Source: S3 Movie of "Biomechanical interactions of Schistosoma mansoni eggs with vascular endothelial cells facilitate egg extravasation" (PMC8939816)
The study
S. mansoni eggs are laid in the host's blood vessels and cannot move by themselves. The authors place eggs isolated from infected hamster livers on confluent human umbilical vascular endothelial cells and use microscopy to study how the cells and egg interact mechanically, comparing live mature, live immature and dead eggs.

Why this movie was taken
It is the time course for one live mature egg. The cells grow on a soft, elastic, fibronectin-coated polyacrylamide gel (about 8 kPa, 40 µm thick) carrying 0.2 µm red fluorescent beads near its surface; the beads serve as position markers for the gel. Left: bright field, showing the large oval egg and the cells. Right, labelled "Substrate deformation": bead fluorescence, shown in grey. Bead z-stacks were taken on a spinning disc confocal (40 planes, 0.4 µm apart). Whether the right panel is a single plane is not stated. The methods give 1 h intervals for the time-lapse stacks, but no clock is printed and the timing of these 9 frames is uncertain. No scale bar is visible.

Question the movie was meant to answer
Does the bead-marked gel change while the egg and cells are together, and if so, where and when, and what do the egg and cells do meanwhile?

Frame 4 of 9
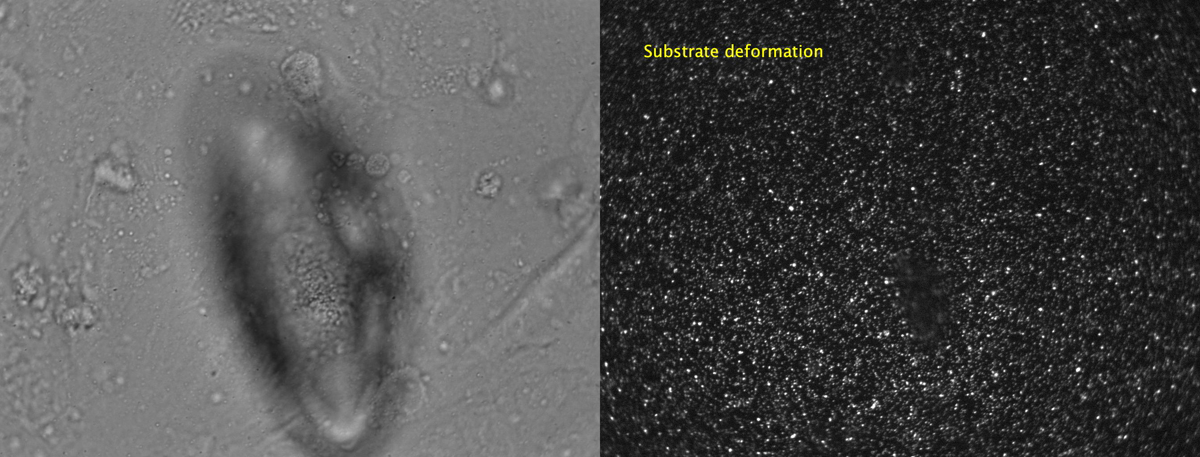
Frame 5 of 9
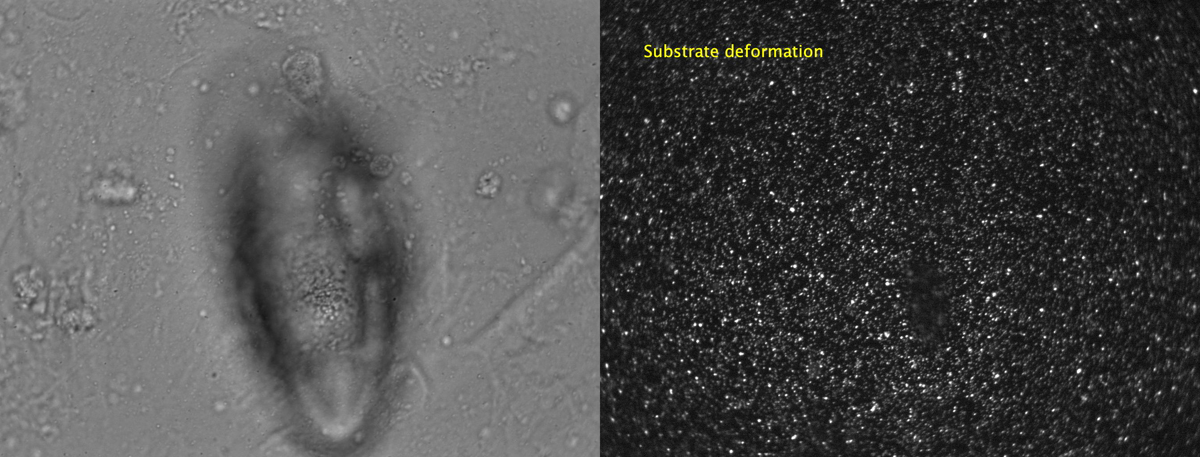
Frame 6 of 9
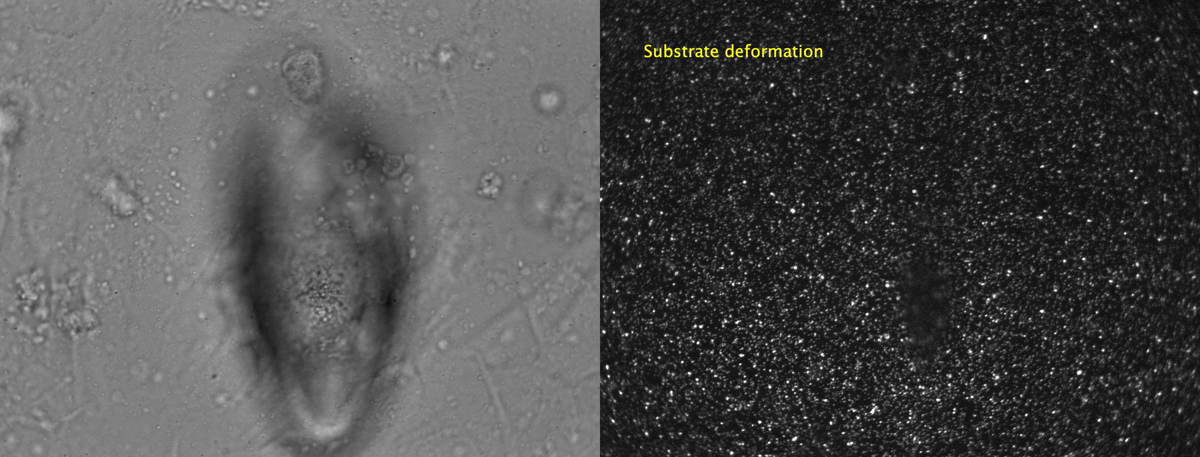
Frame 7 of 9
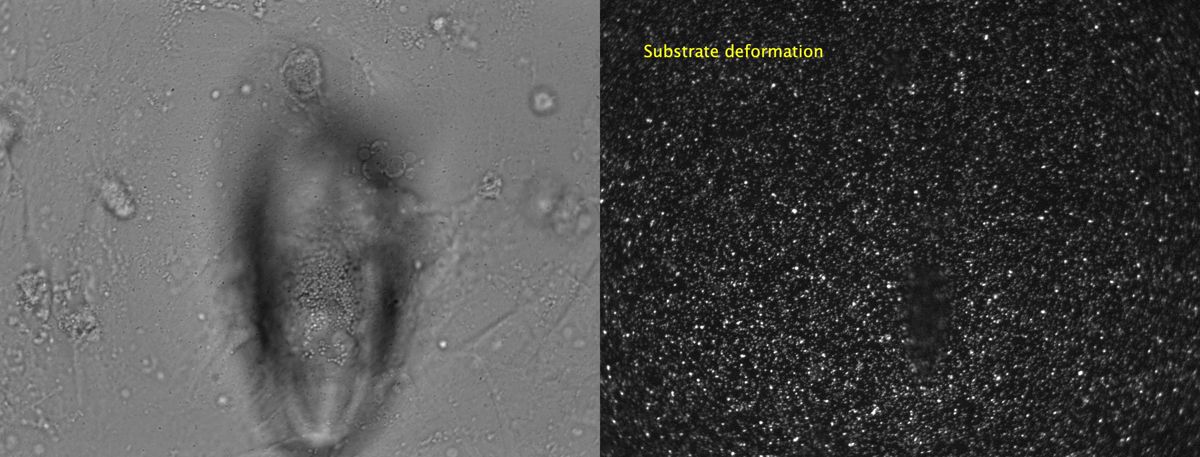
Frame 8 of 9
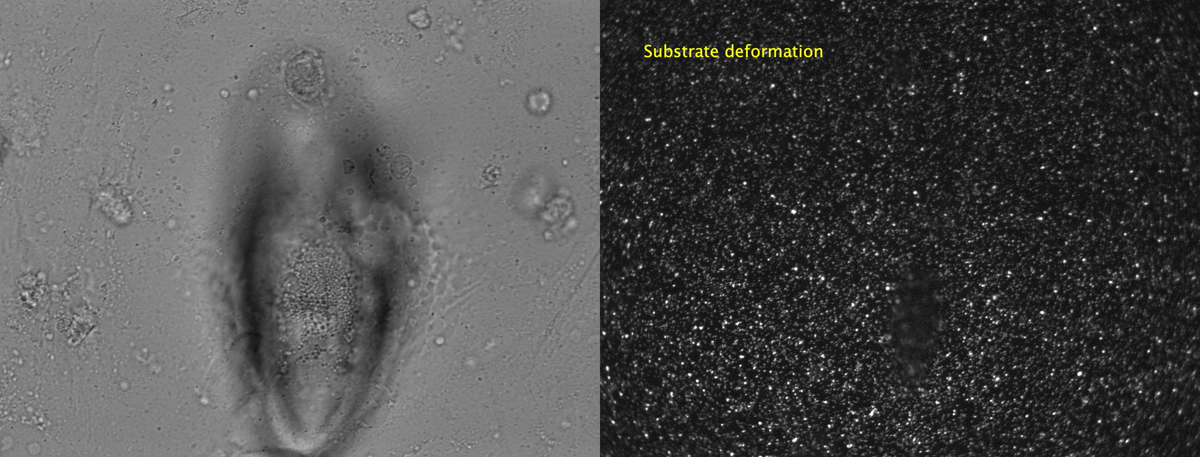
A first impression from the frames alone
The egg swivels about its loaded spot and the gel twists in the same sense. Seen: the egg's long axis turns from clearly oblique to nearly parallel with the side of the view (about 15–20° in the notes). Beads under the narrower end shift with the tip and beads under the blunt half lean the opposite way, while distant beads keep their relative positions. Inference: a gripped contact transmits torque to the gel, so the load includes in-plane twist as well as push. Unequal pulling by cells along the two flanks would supply torque; a larva shifting inside a freely tilting egg is an alternative. Rotation could matter biologically because it would reorient an egg relative to the vessel wall.

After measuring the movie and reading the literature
Egg, its dent and the gel turn together
In the one live schistosome egg filmed, the egg turned about 20 degrees as blood-vessel cells climbed over it, the dent beneath it turned too, and the gel under it shifted by up to about 1.5 micrometres with a small turn in the same direction; what drives the turn was not tested.

Limits first. This is one egg, with nine frames and no dead-egg, cell-free or contractility-blocked bead movie, so cause and mechanism are untested, and nothing here extends to eggs in general.

A schistosome egg cannot move itself, so a turn on a cell sheet needs explaining. This egg turns about 20° clockwise between frames 3 and 9. Distant beads rotate by less than 0.1°, so neither stage nor camera did it. The bead channel gives an independent check: the dark dent turns with the egg, from 19.5° to -8.9° (r=0.996, or 0.95 when the mismatched frame 2 is included).

Under the egg, beads below the blunt half move up and right by about 2 px and those below the narrow half down and left by about 4 px, roughly 1 to 1.5 µm (scale inferred). The key test compared before and during the turn. In frames 1-3 the gel under the egg rotates no more than elsewhere. From frame 3 to 9 it rotates 1.37, 1.08 and 0.78° in discs of rising size, and no off-egg disc matches it (0 of 93, 84, 60; these overlap, so they are not independent). Frames 6-9 alone give the same answer, with little shear. The method returned zero for an untwisted synthetic and the right sign for twisted ones. So the same-sense gel turn is real in this egg.

The gripped-torque reading is weaker. At intermediate frames, one to five off-egg discs match the smaller discs under the egg. The field is no clean whirl: one of eight sectors runs backwards and one is still. Referred to frame 1, shear equals rotation, and the blunt lobe predates the turn. Strict windows lower the rotation by up to a third or so. Gel rotation is not proportional to egg turning, and one degree of gel for twenty of egg implies mostly slip, rolling or re-contact. Cells and egg together can exert almost no net torque on the gel, so only a local, balanced twist is possible. Separate traction hotspots remain a serious rival, and a tilted-image artefact is unlikely but not excluded.

The paper displays the turning egg and dent in Fig 5B and what looks like the same egg in Fig 6D, but plots vertical deformation and monolayer stress, not angles. Nothing on turning was found in its searched text or in the related papers opened. S1 and S2 cannot test it.

Verdict: swivel, co-turning dent and a small same-sense gel turn seen in 1 of 1 egg; a gripped contact transmitting torque about 30%. The deciding test is local torque fitted to 3D bead stacks of live and dead eggs.

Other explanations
1. Independent cell tractions at the two halves that add up to apparent rotation (about 0.4 as main cause of the bead field; overlaps with the best explanation). For: comparable shear, early blunt lobe, one counter-clockwise sector, the paper's disordered tangential hotspots. Against: timing, and little shear in frames 6-9.

2. Gripped contact transmits torque, the first reader's cause (about 0.3). For: same sense, dent turns, timing. Against: 1° of gel for 20° of egg means mostly slipping, rolling or re-contact, and lack of proportion.

3. Optical artefact of tilted bead images plus focus change (about 0.1). For: displacement axes under the egg (-33 to -45°) resemble bead elongation near the centre (-20 to -50°, coherence near 0.1), and stricter windows lower the rotation. Against: axes elsewhere are 53 to 87°, and top and tip zones, both dented in Fig 5B at 1-3 h, move opposite ways; the top dent is faint at 4 h.

4. Stage or camera rotation: excluded.

5. Larval motion drives the turn (about 0.1): S2 shows 0.25° or less, but at 24 h in a gripped egg, so weak evidence.

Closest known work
PMC8939816 (source, opened) is the nearest: same egg; reports vertical push, surrounding pull, disordered tangential traction and stress maps over time. Left as new: the measured egg turn, the dent turning with it, and a co-rotating in-plane gel component over time.
PMC8039384 (passages opened): endothelial forces around leukocytes and ICAM-1-antibody beads; no turning cargo found. It cites Legant 2013 on out-of-plane rotational moments at focal adhesions (PMC3549134, not available).
PMC11876127 (passages opened): proposes anisotropic contraction pushing eggs; no rotation found.
PMC6306409 (searched inside): no match for rotation or orientation.
PMC6946705 (seen only as a search result): forces in immune cell-target contact.

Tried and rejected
First velocimetry run hit its search limit because of drift; redone with pre-shift. Brightest-tip tracking failed in frame 9. Bright-field background registration was unreliable. The pivot estimate (348,281) does not match the dent centre (303-325, 295-327) and is biased by the tip leaving the view, so turning 'about its loaded spot' is not established. Adjacent-frame rotations (0.08-0.16°) are not separable from far regions. A quadratic drift fit kept the two-lobed pattern but changed sector values. A whole vortex was rejected.

